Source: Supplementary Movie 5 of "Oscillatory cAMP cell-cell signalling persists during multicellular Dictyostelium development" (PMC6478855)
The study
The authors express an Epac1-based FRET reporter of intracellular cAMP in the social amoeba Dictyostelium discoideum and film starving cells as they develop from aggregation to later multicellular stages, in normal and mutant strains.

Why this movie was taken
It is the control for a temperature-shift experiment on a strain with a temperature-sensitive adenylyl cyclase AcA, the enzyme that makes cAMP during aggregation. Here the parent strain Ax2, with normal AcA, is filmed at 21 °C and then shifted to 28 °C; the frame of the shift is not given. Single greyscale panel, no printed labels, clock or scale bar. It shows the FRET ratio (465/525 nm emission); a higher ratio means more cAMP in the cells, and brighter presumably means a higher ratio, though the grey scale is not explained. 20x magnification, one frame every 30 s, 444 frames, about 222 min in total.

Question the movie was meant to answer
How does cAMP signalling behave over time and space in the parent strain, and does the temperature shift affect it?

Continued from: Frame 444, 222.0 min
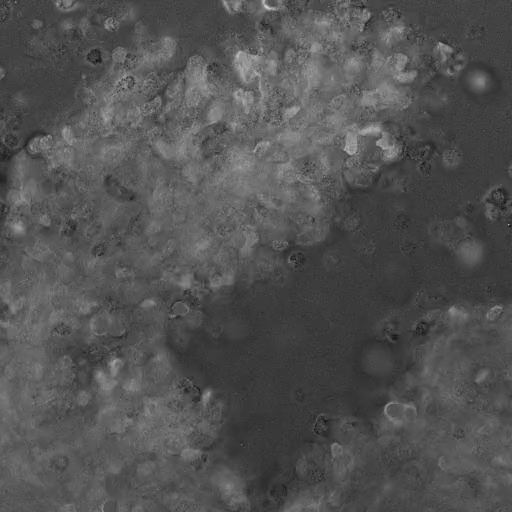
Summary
Starving amoebae relay cAMP: extracellular cAMP activates AcA through cAR1, cells secrete more, and adaptation and phosphodiesterase end each pulse. This mechanism is from other work; the ratio shows only the intracellular result. The cells pulse from the first frame. The opening three minutes are the falling phase of one shared pulse, and further pulses crest every 7.5 min until about 38 min, almost in step across the field. By 41 to 44 min they visibly travel. In the view from 48 min, a crescent-shaped wave develops into a pair of counter-rotating spirals in the middle of the gathering cells. As the cells draw inward into an early mound, the waves come faster: about 6 min apart at 49 to 61 min, 4.5 min at 71 to 87 min, and 3 min by 115 to 139 min, when they sweep outward from a source no longer in view.

After the view jumps at 139 min, layered masses fill the field, part, and contract until 222 min without forming a visible tip. Continuous fronts still cross them, about every 2.8 to 3 min until 200 min and every 3.5 min at the end, with a local swing about as large as at the start. Cell-free gaps do not pulse, so the rhythm is not lamp flicker.

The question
The movie answers this partly. In Ax2, cAMP signalling goes from nearly synchronous pulses to rotating spirals and then to fast waves running through multicellular masses, and it never stops. If the shift occurred before the end, as the control design implies, 28 °C does not abolish relay, contraction or motility. In the paper's companion movie of the temperature-sensitive strain, by contrast, a rhythm of 4.5 to 5 min fades from about 100 min and cannot be detected after about 120 min, although that movie also blurs then and its shift time is not given either. Whether heat changes the rhythm of Ax2 remains open. Most of the quickening is gradual, and known development could produce it: in other work the period falls from 5.6 min in early aggregation to 2.5 min in loose mounds (PMC6345914). The breaks at 48 and 139 min may hide missing time, and a smaller one near 70 min probably hides about a minute. None can be taken as the shift.

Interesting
First, the rhythm quickens while spirals turn. In other work, circulating waves raise the cells' excitability, which speeds the circulation further (PMC10027319). That could explain the shortening from 6 to 3 min here, though the first drop, from 7.5 min, precedes the spirals seen in this view, and warming could contribute. I am sure of the periods and the spirals, not of the cause. The same experiment kept at 21 °C would separate these.

Second, wave speed does not simply follow frequency. From the phase delays, fronts slow as the spirals tighten, to roughly two cell widths per minute at 71 to 82 min, but move about twice as fast in the packed masses, despite shorter intervals. Denser, layered cells may pass cAMP on more quickly, or fronts oblique to the focal plane may only look faster. Imaging the waves in depth would tell.

Third, some cells stay high while neighbours pulse, including a bright-rimmed cell outside the aggregate. They could have defective adaptation or cAMP breakdown, or merely be unhealthy or poorly measured. I am sure they persist, not why. A cAMP-insensitive sensor, viability dye and applied cAMP pulses would help.

